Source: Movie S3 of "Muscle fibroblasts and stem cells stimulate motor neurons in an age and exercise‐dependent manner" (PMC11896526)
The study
The authors isolate muscle stem cells and muscle fibroblasts from human thigh muscle biopsies of donors differing in age and exercise habits. They culture these cells, or medium conditioned by them, with motor neurons from embryonic day 14 rats, and test how each muscle cell type affects the neurons.

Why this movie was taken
It is a preliminary check that human muscle cells and rat nervous tissue are compatible in one culture, before the main coculture experiments. It shows differentiated primary human myotubes cultured with embryonic rat spinal cord explants. It appears to be unstained transmitted-light imaging in a single panel; the orange-yellow tint is not described as a marker. Nothing in the frames is labelled, so which structures are myotubes, explant or other cells is not indicated. Donor, culture age, frame interval, playback speed and scale are not given; there is no clock or scale bar. Movies S1 to S3 share the same description.

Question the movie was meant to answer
How do human myotubes behave over time when cultured with rat spinal cord explants, and does anything in the field move or change, where and in what pattern?

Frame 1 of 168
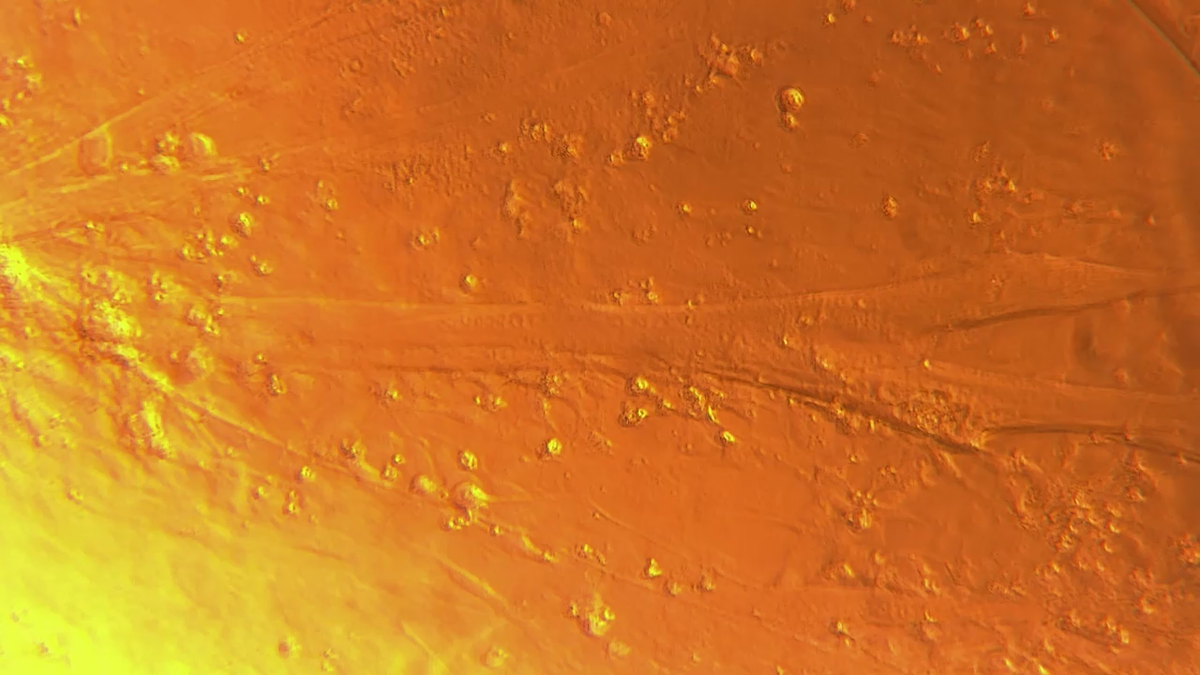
Human muscle stem cells have fused here into myotubes, long multinucleate cells that share the culture with explants of embryonic rat spinal cord. The broad, smooth-edged straps that span much of the field, lie roughly parallel and fork toward one end are probably these myotubes or small bundles of them. Several strands converge on a dense, bright zone at the opposite edge, which could be explant margin or a shared attachment site; without labels I cannot tell, and neurites are too thin to identify confidently. The round, refractile bodies scattered along and between the straps are probably unfused, detached or dying cells, with clumps of debris.

In nerve-muscle cultures generally, motor axons grow out of the explant and release acetylcholine onto myotubes. Receptor opening depolarises the membrane, calcium leaves the sarcoplasmic reticulum, and actomyosin shortens the cell. Rodent and chick myotubes often twitch without nerves, but primary human myotubes usually contract only when innervated or electrically stimulated (PMC6151842). Contraction here would therefore favour nerve drive without proving it.

The movie asks whether the human and rat cells tolerate each other and whether the muscle becomes active. At this point the straps are extended and apparently still attached, so the muscle has kept its elongated form. A single frame cannot say whether they are at rest or mid-contraction.

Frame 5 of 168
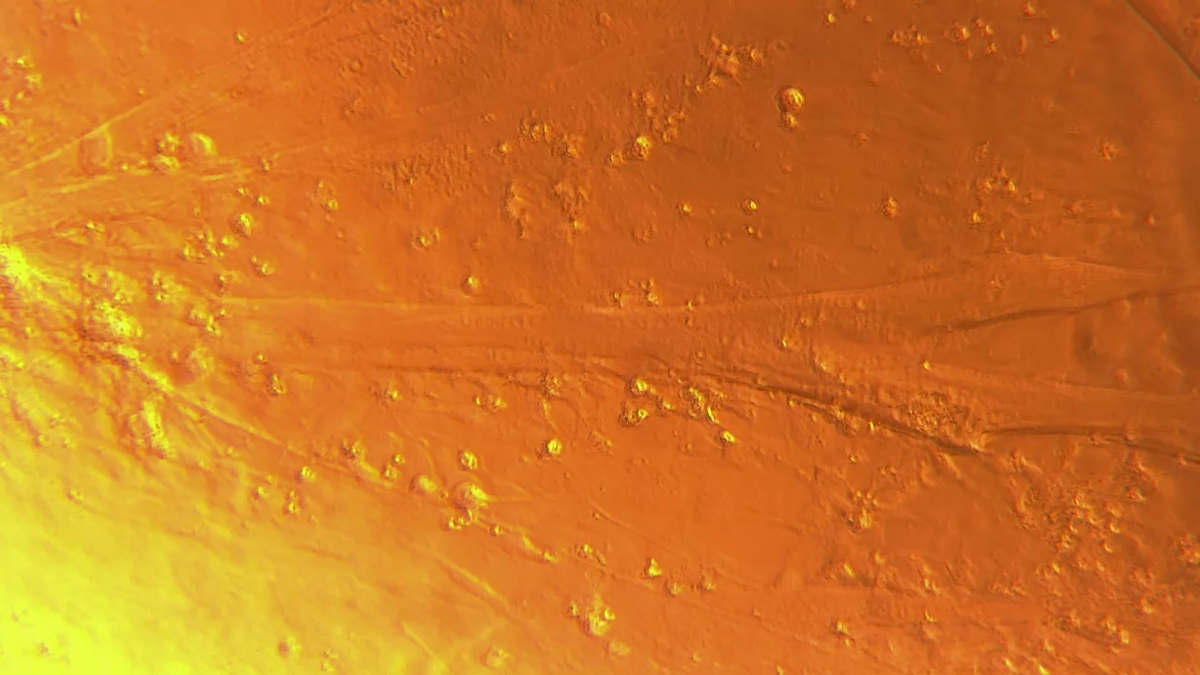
The muscle contracts within these few frames. The forked strap, its dark lower border and the granular cluster beside it shift together between frames 1 and 4, and the strap is still held in the displaced position at frame 5. The part nearer the dense zone is drawn toward the fork, while the border near the cluster and the upper arm of the fork are drawn back the other way. The two sides therefore converge, which is shortening. The strap also swings sideways toward its lower border by about 3% of its width.

Opposed movement of this kind is what actomyosin would produce between two attached ends, and drift of the culture would not. Rounded bodies well away from the strap hold still, while those stuck to its edges travel with it. The strands running into the dense zone are pulled toward the strap as well, but the core of that zone does not move, so it probably acts as an anchor.

The displacement is too small to notice by eye in single frames. One contraction does not show what triggered it: acetylcholine released by rat axons is the likelier cause in human muscle, but the frames contain no measure of nerve activity.

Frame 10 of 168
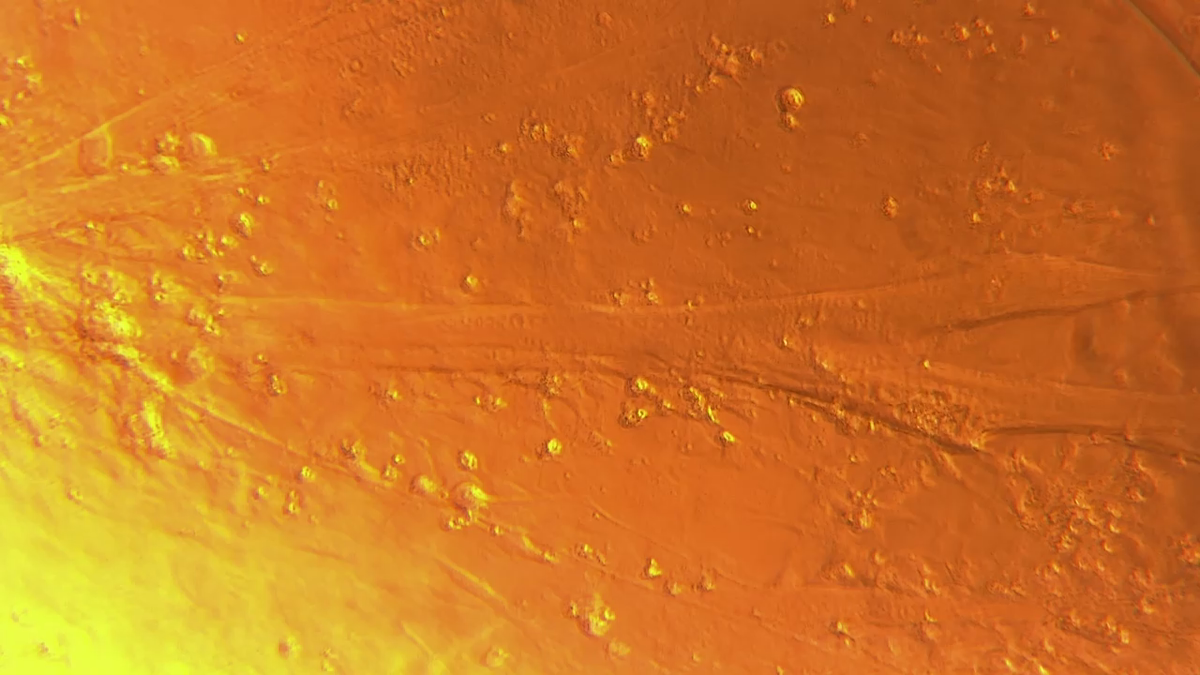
The muscle holds its contraction for several frames and then begins to relax. The border, the granular cluster and the bodies attached to them stay displaced until about frame 8, then start back, and by frame 10 roughly half of the displacement has been given up. The strands beside the dense zone return at the same time, or slightly earlier, so the pull along them is being released too.

The return shows that the earlier shift was a reversible contraction and not slippage or detachment. In muscle generally, relaxation follows when calcium is pumped back into the sarcoplasmic reticulum and crossbridges detach; stretched attachments then pull the cell back to length. The movie shows the recovery but not the calcium.

The plateau before the return is informative. A single twitch would be expected to peak and fall, so a held position hints at repeated firing or slow calcium clearance. With the frame interval unknown, I cannot choose between them. Bodies away from the strap remain still throughout.

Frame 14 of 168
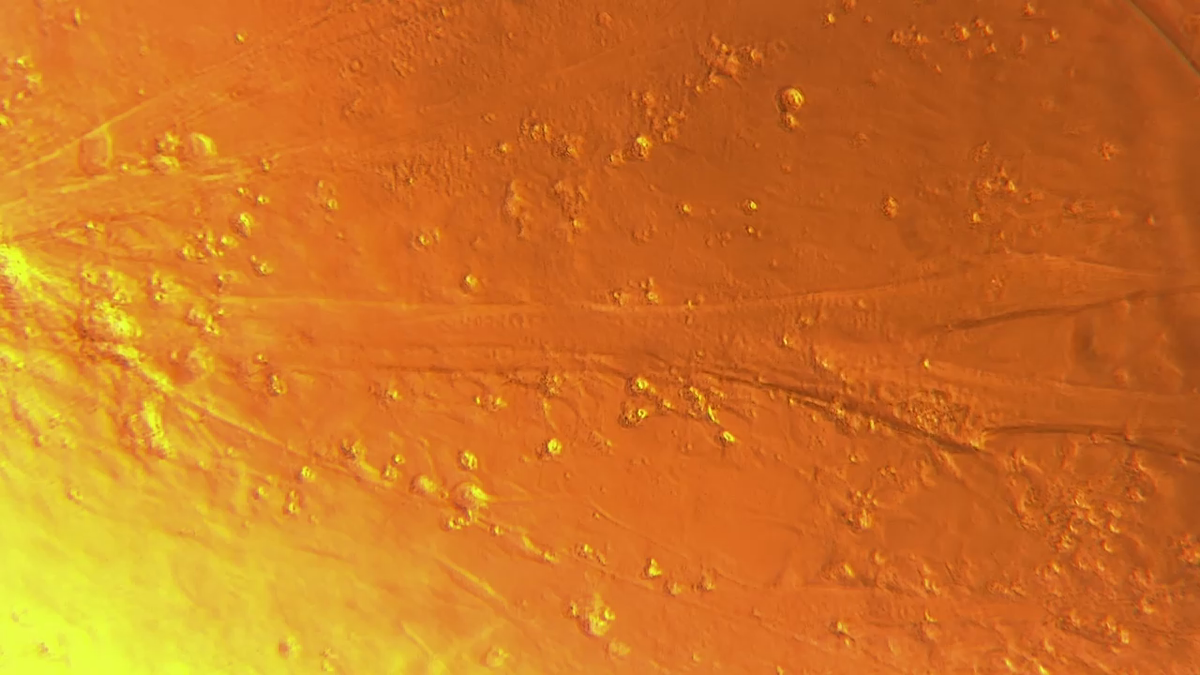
The muscle finishes relaxing over this interval. The dark border and the granular cluster continue back toward their starting position, with less than a tenth of the displacement left at frame 14, and the strands near the dense zone settle with them. The last part of the return is slower than its start, which would fit falling force and elastic recoil from the stretched attachments, though neither is measured.

The strap regains its fork, borders and attachments without visible tearing. Its ends therefore withstood the contraction, and no lasting contracture follows it.

A faint row of small, evenly spaced rounded outlines runs along one band of the strap. These are probably aligned nuclei, which are common in cultured myotubes and would support the strap being fused muscle, but surface granules or vesicles could look similar without a nuclear stain.

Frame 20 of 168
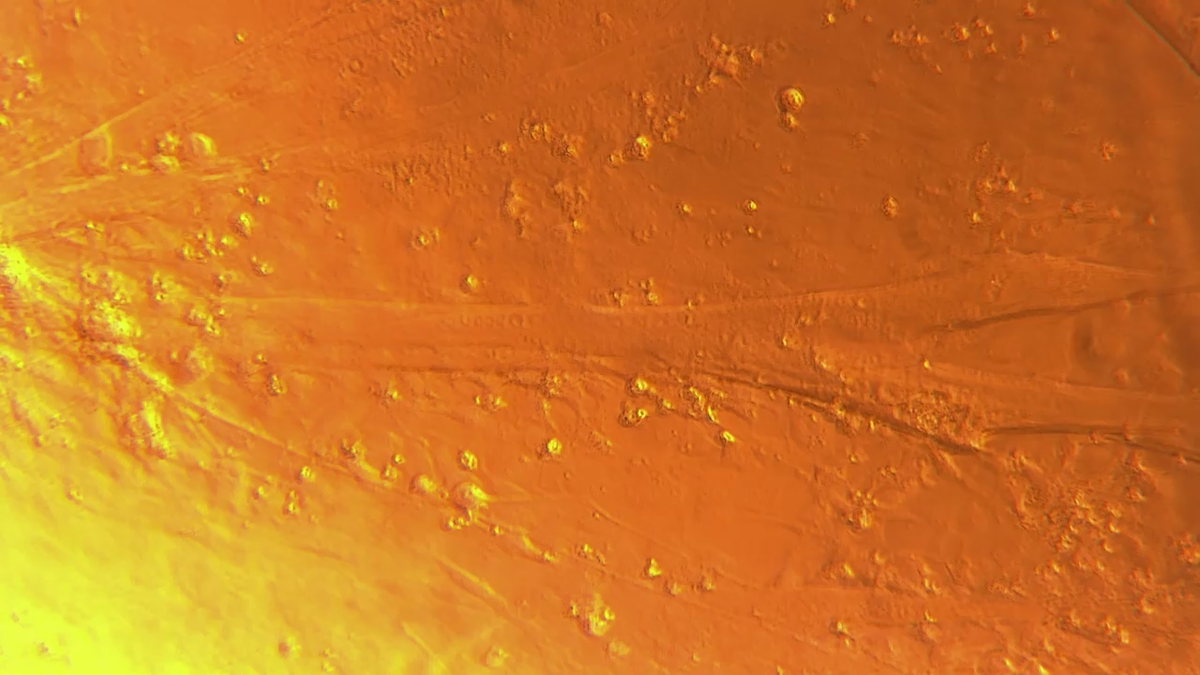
The muscle rests and then starts a second contraction. The strap lies still at its relaxed length from about frame 15 to frame 19. In the single step to frame 20 the border and granular cluster jump about halfway to the position they held in the first contraction. The onset is far quicker than the relaxation that preceded it, as expected if calcium release switches actomyosin on rapidly and its removal is slower.

The strands beside the dense zone, the middle of the strap and both arms of the fork start moving within about one frame of each other. No wave can be followed along the muscle at this frame rate. Either excitation spreads quickly along coupled or fused muscle, or several myotubes receive a common signal; a moving part could also simply drag its neighbours.

This contraction starts about 18 frames after the first. Two events cannot establish a rhythm, but they show that the muscle recovered enough to be activated again. The rounded cells show no obvious blebbing, bursting or increase in number, so there is no sign of acute damage in this short stretch.

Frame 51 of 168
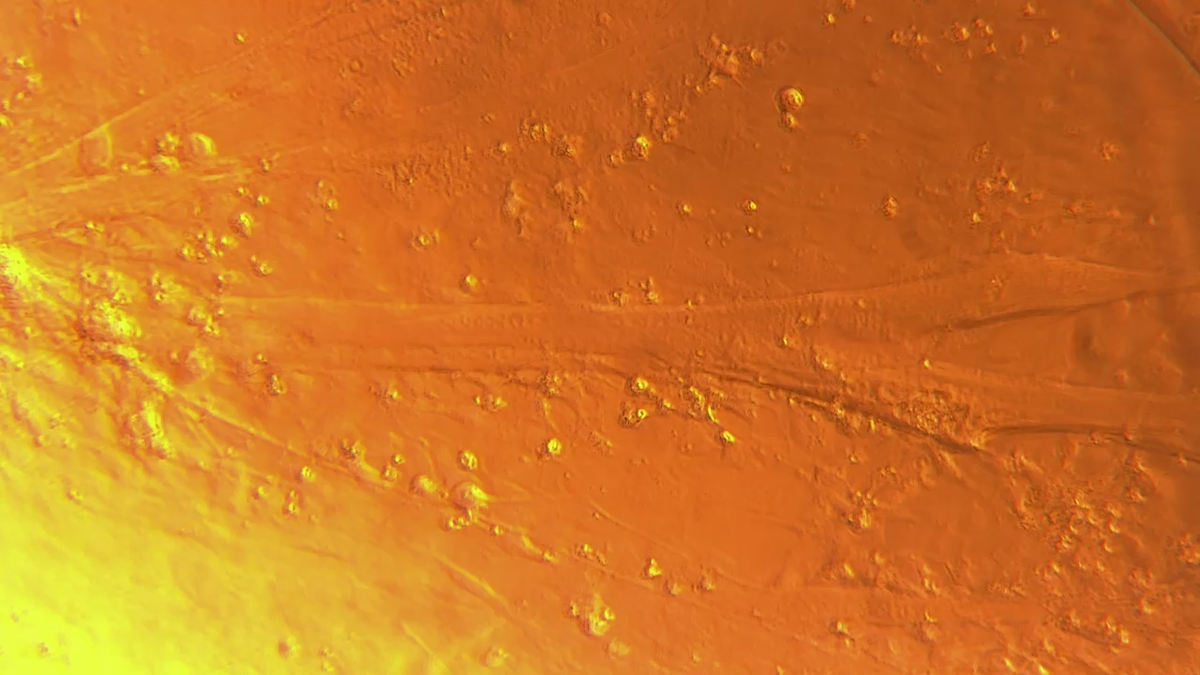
The muscle completes its second contraction and makes a third, and it is almost fully relaxed again by frame 51. The second is held until about frame 25 and has largely recovered by about frame 32. The third begins near frame 38, is held until about frame 44 and then relaxes. Each time the border and granular cluster move by the same small amount, roughly 3% of the strap's width, and return to the same place.

Three onsets about 18 frames apart indicate a repeating trigger rather than chance twitches. The constant size suggests that each event activates the same muscle to a similar degree, with no fatigue so far. Spontaneous firing of the myotubes or repeated bursts from rat motor neurons could both do this, and no synapse or nerve signal is visible.

The row of rounded outlines rides with the strap during contraction, which ties it to the muscle and fits nuclei inside a fused cell, though attached granules would ride along too. The refractile bodies away from the strap neither move nor visibly increase.

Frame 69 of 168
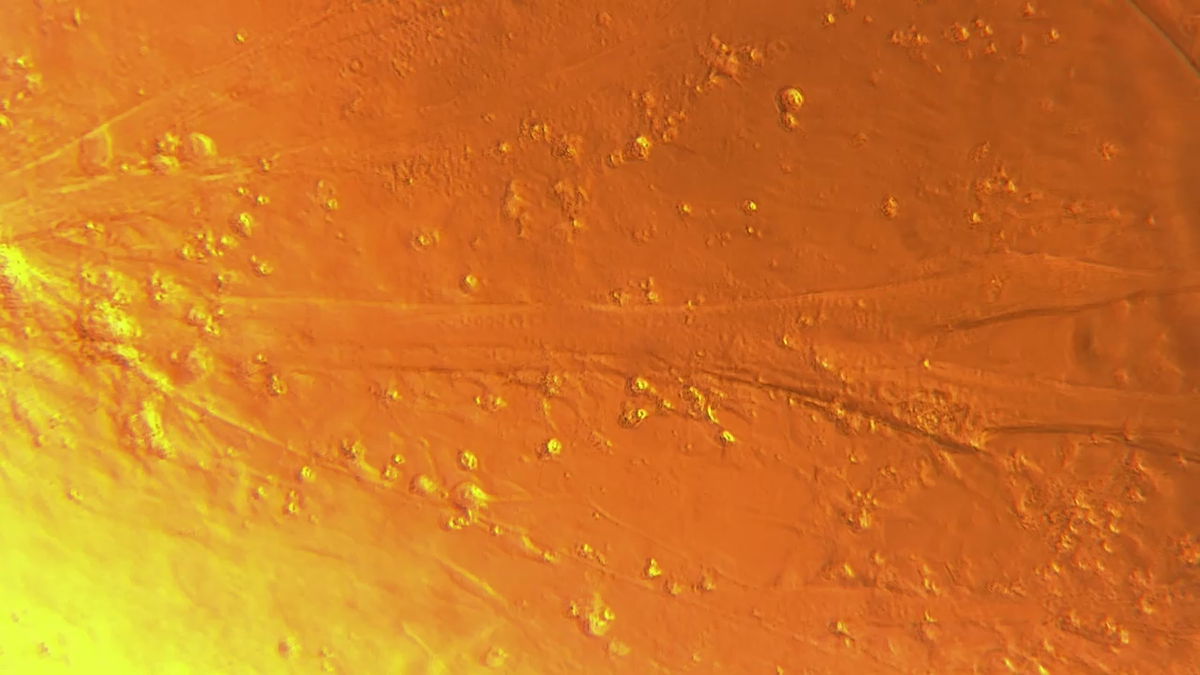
The muscle makes one full contraction in this interval, its fourth, and is close to its resting position again at frame 69. The strap stays relaxed until about frame 55, shifts abruptly at frames 56 to 58, holds until about frame 62 and returns over the next several frames. Its start and end look alike only because the whole cycle fits between them.

The movement repeats the earlier pattern. The two sides of the strap converge, the strands near the dense zone are drawn toward it, and attached bodies swing with the border while distant ones stay put. The same cells are therefore probably being recruited in the same way each time. The onset again comes about 18 frames after the previous one.

No progressive shortening or detachment builds up, so relaxation keeps pace with activation. In a culture where nerve drives human muscle, such a steady cycle would mean repeated transmission; here the contact between axon and myotube remains unseen.

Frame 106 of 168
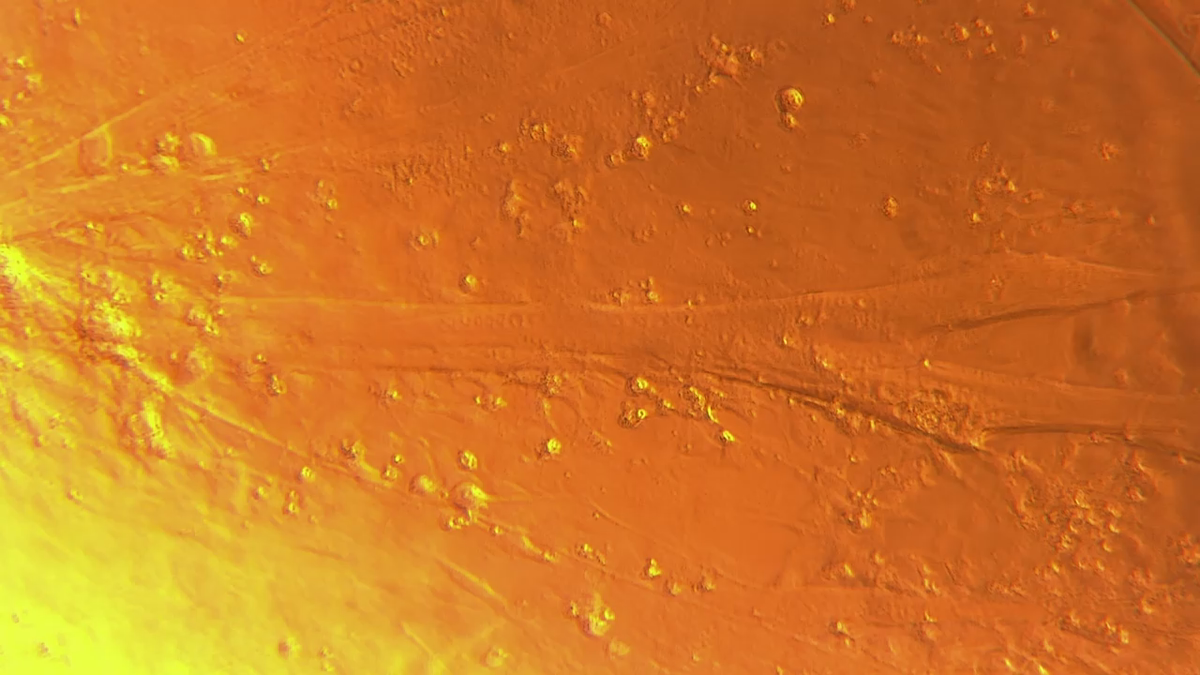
The muscle contracts twice in this longer stretch, starting near frames 75 and 92, and is relaxed again at frame 106. Each contraction is displaced by more than half for about 8.5 frames, so the strap spends nearly half of every cycle shortened. The onsets are 18 and 17 frames after their predecessors, which makes this a nearly regular rhythm. The size of the movement has not changed since the earlier contractions.

The fast onset, flat plateau and slower return argue against random flicker, as does the stillness of bodies away from the strap. A plateau followed by recovery could mean that each cycle is a short burst of action potentials whose twitches fuse. Rodent embryonic spinal cord cultures do produce spontaneous network bursts (PMC7198714), so a bursting explant is a plausible driver. Slow calcium handling in immature muscle could also prolong each event.

The return is slightly earlier beside the dense zone than at the granular cluster, perhaps because the two regions relax or are loaded differently. No lasting contracture or detachment follows.

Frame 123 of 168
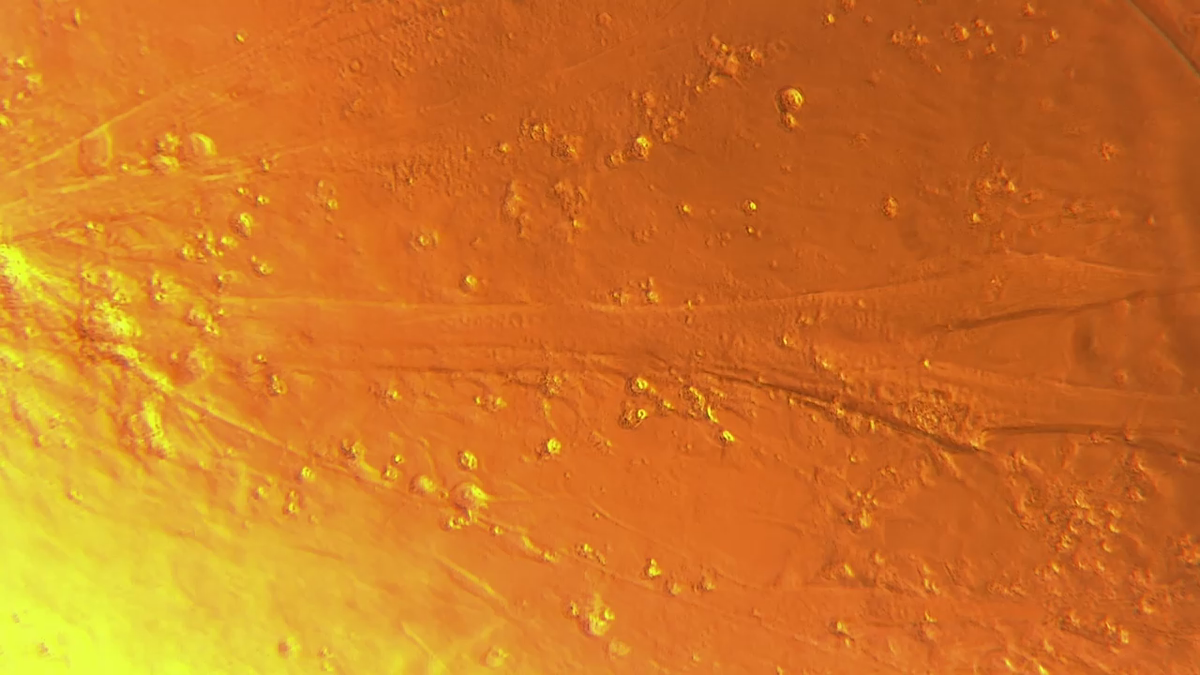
The muscle makes its seventh contraction here and is back at rest by frame 123. The strap shifts abruptly near frame 109, about 17 frames after the previous onset, holds until about frame 114 and then relaxes. The border, granular cluster and bodies attached to the strap are carried with it, while the loose bodies farther off stay still. The direction and size match the earlier contractions.

The interval is slightly shorter than the usual 18 frames, but the plateau and amplitude are unchanged. The trigger therefore varies a little in timing without altering how strongly the muscle responds. That could come from a spinal circuit or from the myotube membrane itself, and the movement cannot separate them.

Complete recovery each time argues against sustained calcium overload, which would probably leave a contracture, and against failing adhesion, which would leave a retracted end. The refractile cells show no obvious increase, so the contracting culture remains structurally stable.

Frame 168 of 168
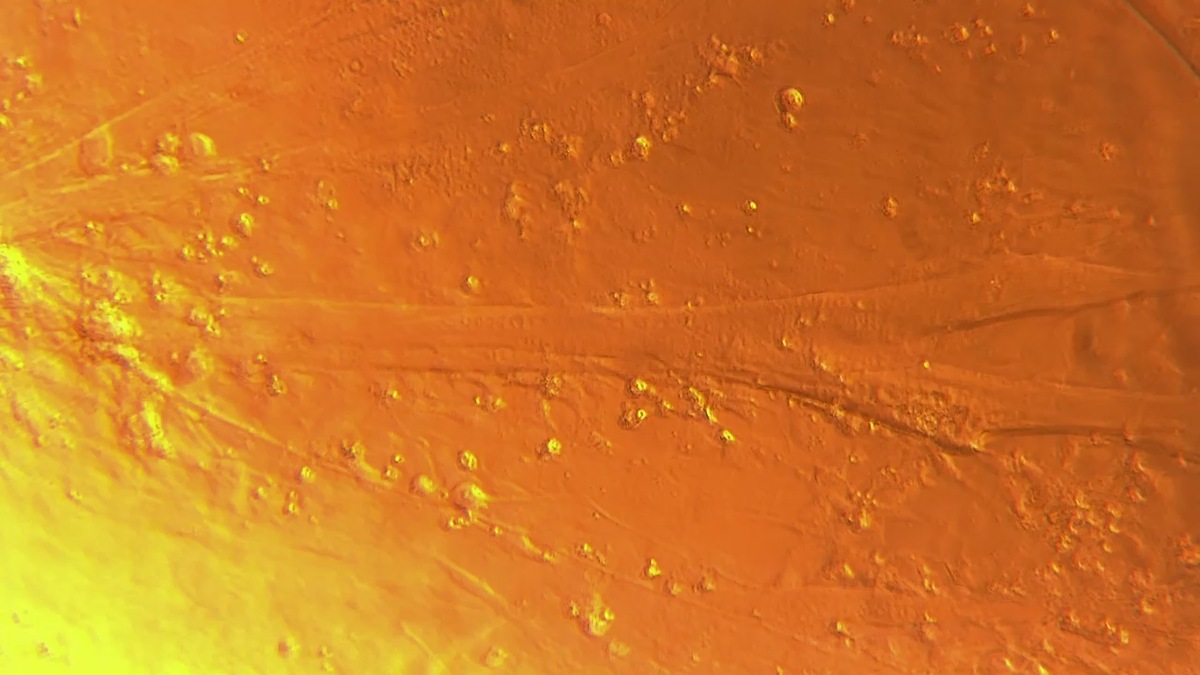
The muscle contracts three more times, starting near frames 127, 145 and 164, and the movie stops during the last of these. The first two follow the established cycle: an abrupt shift, a held position and a slower return to the same resting place. At frame 168 the strap is still displaced, so the ending does not show a resting muscle.

The final interval, about 19 frames, is the longest, yet the two complete contractions are as large as the earlier ones. There is no measurable fatigue, run-down or loss of anchorage over this recording. The same opposed pull recurs: the middle stretch shortens while the strands toward the dense zone are drawn after it.

In comparable rat-human cultures, acetylcholine receptor blockers stop the contractions (PMC6151842), which makes motor neuron drive the likelier trigger here. This movie includes no such block, so that remains an inference. No strap retracts and the rounded cells do not visibly multiply, but a short recording cannot establish longer-term compatibility.

